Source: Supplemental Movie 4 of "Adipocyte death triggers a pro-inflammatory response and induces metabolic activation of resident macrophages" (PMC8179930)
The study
The authors use a laser to kill single fat cells (adipocytes) in living pieces of mouse adipose tissue kept in culture, film the tissue for days, and study how the tissue's macrophages respond.

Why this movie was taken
It is example footage of the laser injury model. The tissue is epididymal white fat from lean, chow-fed double reporter mice (Csf1r-eGFP x Adipoq CreERT2:tdTomato), cultured for 3 days before imaging. Macrophages carry GFP (green); adipocytes carry tdTomato (red). One adipocyte per explant is irradiated for 45 s at its supposed nucleus; the target is not marked in the first and last frames. Confocal stacks (200 µm deep, 10 µm steps) were taken once per hour; whether the movie shows projections is not stated. Single panel. The printed clock runs from 0 h to 97 h; the exact moment of irradiation relative to 0 h is not stated. The length of the white scale bar is not given for the movie.

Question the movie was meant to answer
After one adipocyte is injured, do the macrophages and adipocytes around it change in position, number or shape, and if so when and where?

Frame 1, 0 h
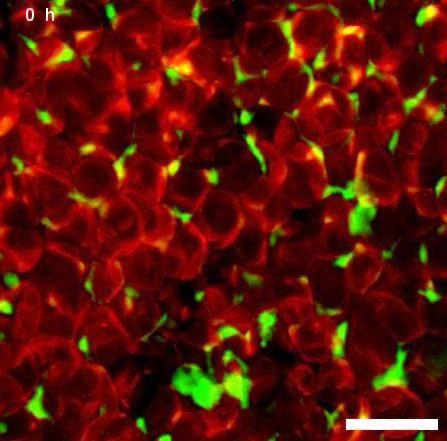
This is living epididymal white fat, built mostly of adipocytes, each a single large lipid droplet wrapped in a thin shell of cytoplasm. tdTomato marks that shell, so the adipocytes appear as closely packed rings around dim, lipid-filled centres, thickening at corners where cytoplasm, and probably the nucleus, collects. Macrophages, reported by Csf1r-driven GFP, sit in the narrow spaces between them. From other work, resident macrophages in lean fat sample their surroundings and clear debris and lipid. A dead adipocyte is too big for one macrophage to engulf, so many gather around it as a crown-like structure and digest it from outside. Killing one adipocyte tests whether its neighbours' macrophages detect that death, how far the signal reaches and how long clearance takes.

At 0 h the tissue looks largely at rest. Most macrophages are single and scattered, small or stretched along adipocyte borders, and none encircles a fat cell. It is not wholly uniform: a few large, bright macrophage masses already exist, probably clusters or swollen cells responding to earlier damage from dissection or culture. Where the two reporters overlap, the macrophage may simply lie over adipocyte cytoplasm within the depth sampled, so overlap alone does not show uptake. No adipocyte can yet be identified as the injured one.

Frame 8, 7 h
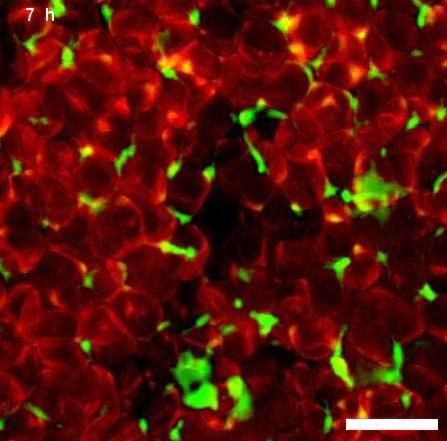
One adipocyte near the middle of the tissue has probably just died, its neighbours on one side were affected too, and the macrophages have not yet gathered. The central cell's complete tdTomato ring at 0 h is almost gone by 1 h and does not return by 7 h. Two or three adjoining adipocytes lose part of their signal in the same hour, up to about two thirds in one, while those on the opposite side stay bright. This graded loss fits a ruptured target spilling cytosolic tdTomato at the centre of a wider irradiated patch. In other tissues, laser wounds destroy central cells and leave a surround with leaky membranes, where many cells survive [PMC8476025]. Bleaching by the beam would also be graded, so lost fluorescence alone proves neither death nor injury.

The macrophage already at the central cell's edge stays there, and by 7 h a second, elongated one lies across the adjacent adipocyte, pointing roughly toward the dark cell. That could be early recruitment or ordinary patrolling.

Macrophages are motile elsewhere too. The large mass to one side spreads and reshapes hour by hour, and from about 4 h macrophages form a partial arc around another dark space, already dark at 0 h, perhaps older damage. Recruitment must therefore be judged by sustained accumulation.

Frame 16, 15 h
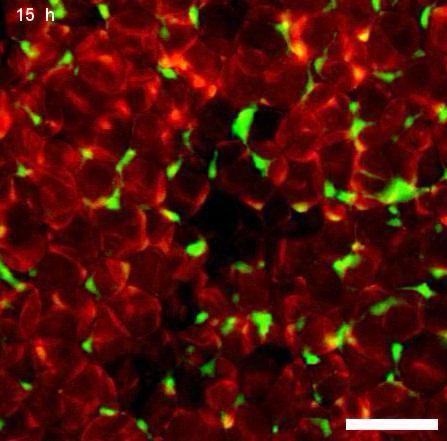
By 15 h the probable dead adipocyte still has no crown, so any recruitment to it is slow. Its tdTomato has not returned, which makes a passing loss of focus less likely. Of the two macrophages beside it, the elongated one has drawn up its tail and rounded against the border facing the dark cell, while the other has shrunk back slightly. One cell shifting its weight toward the corpse could be early engagement, but the local number has not risen.

Macrophages elsewhere change more. The large cluster farther away thins from about 8 h, is mainly one compact bright cell by 11 h, and loses that cell between 14 and 15 h. Its members may have dispersed, left the imaged depth or died. The arc around the older dark space instead thickens into a crescent hugging one side, and its persistence suggests macrophages attached to a remnant there. The other large mass breaks into strands, then ends as a spindle with long processes, probably highly motile cells.

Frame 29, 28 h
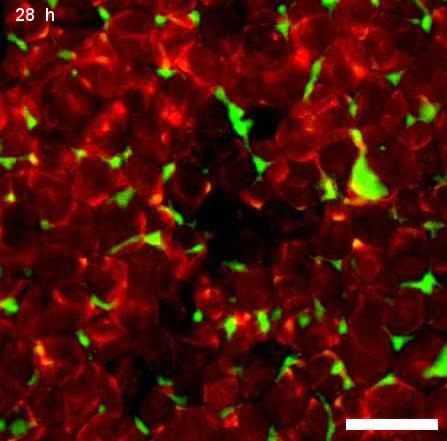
Over a day in, the probable dead adipocyte still has no crown, yet the injured patch has grown darker: tdTomato keeps fading from the adjoining adipocytes that dimmed at 1 h, and the tdTomato-poor area around the target roughly doubles between 1 and 28 h, with no such spread in tissue farther away. That fits slow leakage or decline in injured neighbours, though a local change in focus could contribute. Macrophages gather around none of them.

The macrophages at the target's border change shape without increasing in number. The one that had rounded against it thins to a sliver by 19 h and stays small, which weakens my suggestion of early engagement. Another lies about one adipocyte away by 24 h and draws out a long process on its far side by 26 h. It may be approaching, but it has not reached the dark cell.

The strongest gathering is elsewhere. The distant spindle curls into a crescent by 19 h, then becomes a broad mass between adipocytes from about 21 h. It could be several macrophages or one swollen cell, perhaps on another remnant. A second large mass enters from the tissue margin at 21–22 h. The macrophages beside the older dark space stretch and reshape along one side without enclosing it, suggesting continued attachment rather than a complete crown.

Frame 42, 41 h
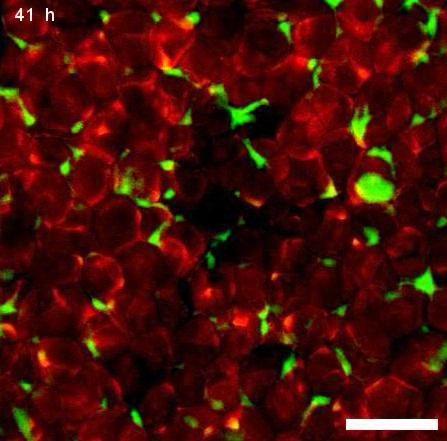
Nearly two days in, the probable dead adipocyte still has no crown, but macrophages begin to touch it at more than one point. From about 33 h, small irregular pieces come and go along one edge, and from 36 h isolated bodies also appear briefly against other edges. They could be thin processes, or cells only partly within the imaged depth; none stays long enough to count as attachment. The macrophage I thought might be approaching stays about one adipocyte away, redirecting its processes, which favours local probing over directed migration.

At the older dark space, the attached macrophages extend their contact along a second side. The main cell meets a small macrophage that had appeared on that rim at 32 h; they touch by 36–37 h, separate at 38 h and rejoin from 39 to 41 h. That repeated contact fits engagement with a remnant, though most of the rim remains bare.

The large distant mass rounds up by 30–32 h and stays put, flaring at 39 h. By 41 h it is compact again with a separate crescent beside it, perhaps a cell that split off or arrived. The mass at the margin dwindles, and a gathering on the opposite side peaks near 34 h then disperses, so many clusters here are transient.

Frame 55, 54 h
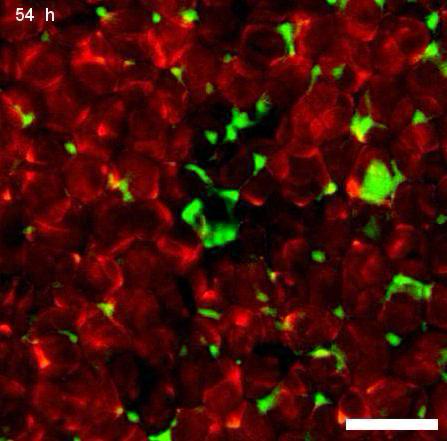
Macrophages now engage the probable dead adipocyte, after a lag of about two days and then within a few hours. Up to 45 h only small pieces lie along its edge. At 46–47 h three separate bodies sit on different sides of it, so the first lasting contact is made at several points rather than spreading from one. Thin arcs link these sides at 48–49 h, and by 50 h they form a slender, nearly complete ring, the first crown-like arrangement here. The ring is then remodelled: at 51–52 h the macrophages bunch on one side, and by 54 h they are thick bodies around a still partly open space. This probably marks a shift from touching the corpse to digesting it, though shrinkage of the remnant isn't shown.

The strip of tissue just outside the corpse holds fewer macrophages as the crown forms, which suggests that near neighbours supply part of it. One extends a long process toward the crown at 52 h; at 53–54 h an elongated cell lies along that path and the old position is empty. Others may have come from outside the imaged depth.

At the older dark space, the extended arm is lost by 45 h, and several separate bodies gather by 54 h. The large distant mass persists.

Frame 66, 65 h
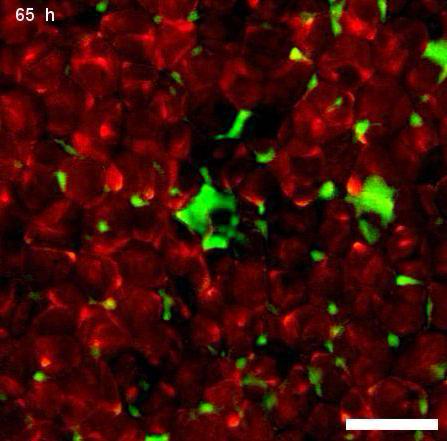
The crown on the probable dead adipocyte thickens, but it has not closed over the corpse. At 55–56 h the macrophages again form an almost complete ring, thickest on one side. At 59 h the ring is whole and a strand of cells briefly bridges it to a nearby macrophage. By 60 h faint, mottled GFP covers most of the dark space; it reopens widely at 61–62 h, is largely covered at 63 h, and at 65 h an off-centre opening still takes up about a quarter of the corpse. Such hourly reversals suggest cells sliding over a three-dimensional remnant, with focus perhaps contributing, rather than steady shrinkage. Still, ten hours of unbroken attachment fits digestion from outside, probably of lipid too large for one cell to engulf. Individual borders cannot be resolved, so fusion is possible but not shown.

Small macrophages appear on the crown's flank at 63–65 h, perhaps recruits. At the older dark space, a brief chain of cells at 58 h gives way to one main elongated macrophage, so engagement there is waning. The large distant mass persists. Nearby adipocytes attract no crown, including those that dimmed with the target, so the macrophages single out one corpse.

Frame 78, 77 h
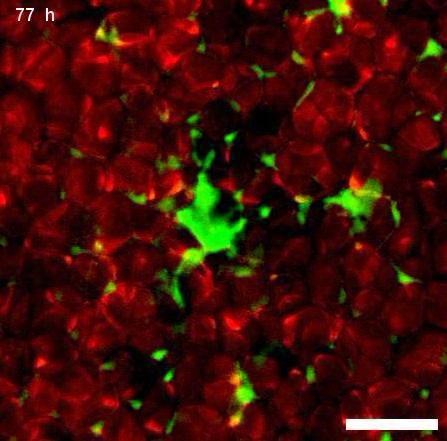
The crown spreads over more of the probable corpse, opening and closing almost hourly, then breaks its symmetry and extends outward. The open side at 67 h is largely covered by 68 h; at 70 h only a few small pits remain, and at 71 h one central opening is back inside a thick collar. Dim GFP veils the space at 73 and 75 h, but it stands open at 74 and 76 h, as would happen if thin macrophage sheets slid across a lipid remnant, with focus perhaps adding to the flicker. By 77 h the mass has shifted to one side, leaving a ragged gap on the opposite flank. That gap argues against completed clearance, and lipid loss cannot be read directly because lipid is unlabelled.

The crown also reaches out. A broad arm extends on one side at 72 h and is soon withdrawn, and from 74 h another arm points toward the older dark space, where the elongated macrophage has given way to small bodies since 73 h. On the opposite side, macrophages trail away at 77 h. These could be recruits joining or cells leaving; hourly sampling cannot tell.

The large distant mass dims and turns ragged at 74–75 h, then becomes branched by 77 h, so it too is reorganising.

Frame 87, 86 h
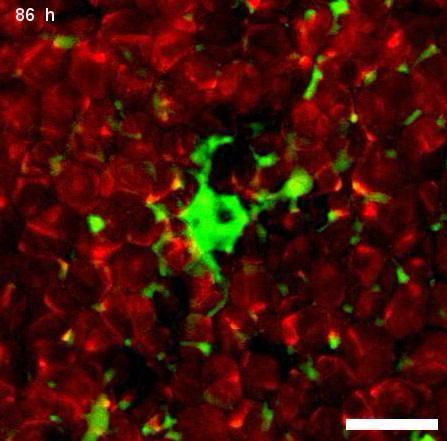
The crown covers the probable dead adipocyte more fully than before, then connects outward again. The ragged gap becomes an enclosed off-centre space at 78 h, is veiled at 80 h, reopens at 81 h, and by 83–84 h macrophages cover almost the whole corpse in a compact mass. At 85 h faint pits return, and at 86 h a small, sharply bounded hole. Cover this complete is new, but an opening that comes and goes within an hour tracks the position of the cells, so it cannot be used to size the lipid remnant.

The large distant mass makes an excursion toward the crown: it stretches at 78 h, its body lies about one adipocyte diameter nearer at 79–80 h, and by 82–83 h it is back at its old site. At 84–85 h it sits nearer the crown again as ragged pieces. By 86 h the old site is largely empty, while a rounded macrophage lies midway, joined to the crown by a thin strand. Recruitment is likely, but hourly frames cannot confirm identity.

The crown touches the macrophages beside the older dark space through a thin arm at 81 h, loses contact, and meets them again through a thicker arm by 86 h, while a slender process extends opposite. Shared contact does not establish fusion.

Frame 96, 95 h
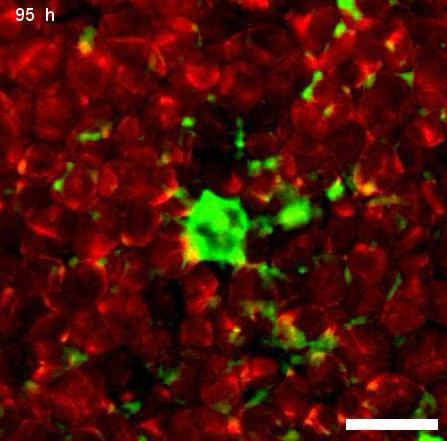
A large macrophage reaches the crown, and the crown then drops its long outward connections while small macrophages keep docking and leaving at its flank. At 87 h a bright, ruffled mass, probably the rounded cell seen midway an hour earlier, lies directly against the crown. At 88 h it is gone. It may have merged into the crown, moved out of the imaged depth or left. A ruffled macrophage touches the same flank at 90 h, a thicker one is broadly attached at 91 h, only strands connect it at 92–93 h, and at 94 h a rounded one stands apart, so stable joining is not shown.

The arm to the older dark space is lost by 87 h and the long process opposite by 88 h, leaving small separate macrophages around the older space. That link was therefore brief, probably probing or passing cells rather than lasting fusion.

Cover over the corpse keeps reorganising: it is almost complete at 90 h, a distinct hole opens on another side at 92–94 h, and several dim pits replace it by 95 h. The crown's overall footprint stays similar, so digestion probably continues but no shrinkage is measurable. A looser gathering a few adipocytes away, present on and off since about 89 h, may be transient.

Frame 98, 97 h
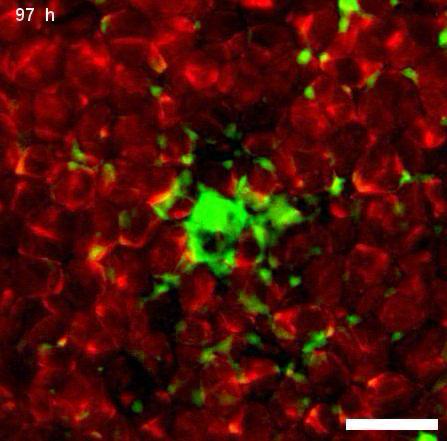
The crown is still active at four days, holding its place over the probable dead adipocyte while its macrophages keep probing outward. At 96 h it sends a thick arm partly around a neighbouring adipocyte, with small macrophages just beyond the tip. By 97 h that arm has withdrawn or broken up. The adjoining adipocytes on this side, dim since the first hour, now show clearer tdTomato. If these are the same cells and not others moved into view, they survived the irradiation, and the arm gives no sign of a second death.

Within the crown, macrophages pack densely over one half while the pits in the other half merge into a dark opening by 97 h. The remnant therefore may not be fully cleared.

The rounded macrophage standing apart at 95 h loosens, then spreads processes that meet the crown at 97 h, and more small macrophages lie around the flanks. The looser gathering farther away thins out over the same two hours, but tracks between them cannot be followed. Overall, the sustained response is slow and local: about two days' lag, then two days of crown remodelling around one cell, with most surrounding adipocytes staying in place.

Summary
White fat is packed with lipid-filled adipocytes, with macrophages between them that sample the tissue and clear dead cells. A dead adipocyte is too large for one macrophage to engulf, so several surround it as a crown and digest it from outside [PMC4878183]. Here, one adipocyte near the middle lost almost all its tdTomato between 0 and 1 h, making it the probable laser target. Several neighbours on one side dimmed with it and darkened further over the first day, yet none drew a crown. Macrophages touched the target only in small, passing pieces from about 33 to 45 h. At 46–47 h three bodies sat on different sides of it, and by 50 h they formed a nearly complete ring. The crown thickened, opened and closed almost hourly, and covered nearly the whole corpse at 83–84 h. A large macrophage mass reached it at 87 h and was then lost from view. The crown stayed at the same site through 97 h with a dark opening still inside, so clearance is not shown to be complete. Other clusters formed and dispersed meanwhile.

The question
Yes for the macrophages, but the movie answers the whole question only partly. Scattered macrophages give way to a crown at 48–54 h and a dense mass at 65–97 h, confined mainly to one probable corpse. GFP covers under a tenth of it before 48 h, about a third at 54 h, about nine tenths at 83 h and about two thirds at 97 h. Cell number there probably rises too, but merged borders prevent counting. Macrophages change from small or elongated to broad and branched, and the strip just outside the corpse holds fewer of them as the crown forms. Most adipocytes keep their positions; a few beside the target dim early and appear clearer again by 97 h, with no second crown. The target is unmarked, the irradiation time is unknown, and this is one explant without an unirradiated control. Cultured explants also form crowns through inherent cell death [PMC11640804], and distant macrophages grow fainter late in the movie, so causation, exact lag and whole-field numbers remain uncertain.

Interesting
1. Macrophages assemble abruptly after about two days of little contact, whereas resident macrophages in laser-damaged cornea extend processes within minutes [PMC9939765]. The corpse may need to expose lipid or another late signal, or early responders may recruit others. I am fairly confident of the timing, but not the cause. Membrane-integrity and lipid dyes, faster imaging and blockade of candidate attractants would test this.

2. Several adipocytes dim with the target, but macrophages crown only one. The others may have been bleached or briefly leaky yet alive, so macrophages may read death rather than exposure to the beam. Confidence is moderate, because cell identity late in the movie is uncertain. A membrane-impermeant dye added just after irradiation, with a bleaching-only dose as control, would test this.

3. The crown's opening closes, moves and reopens from 60 to 97 h, often within an hour. Macrophages may slide over a persistent lipid remnant, so opening size may not measure digestion. Confidence is moderate, because focus could contribute. Lipid labelling with full three-dimensional reconstruction would separate these.

4. A large distant macrophage mass holds its site for days, makes a return trip toward the crown at 78–83 h, and a similar mass lies against the crown at 87 h. Macrophages may leave an older site for a newer one and join it, but confidence is low. Photoconverting the distant mass and sparse multicolour labelling would test movement and fusion.

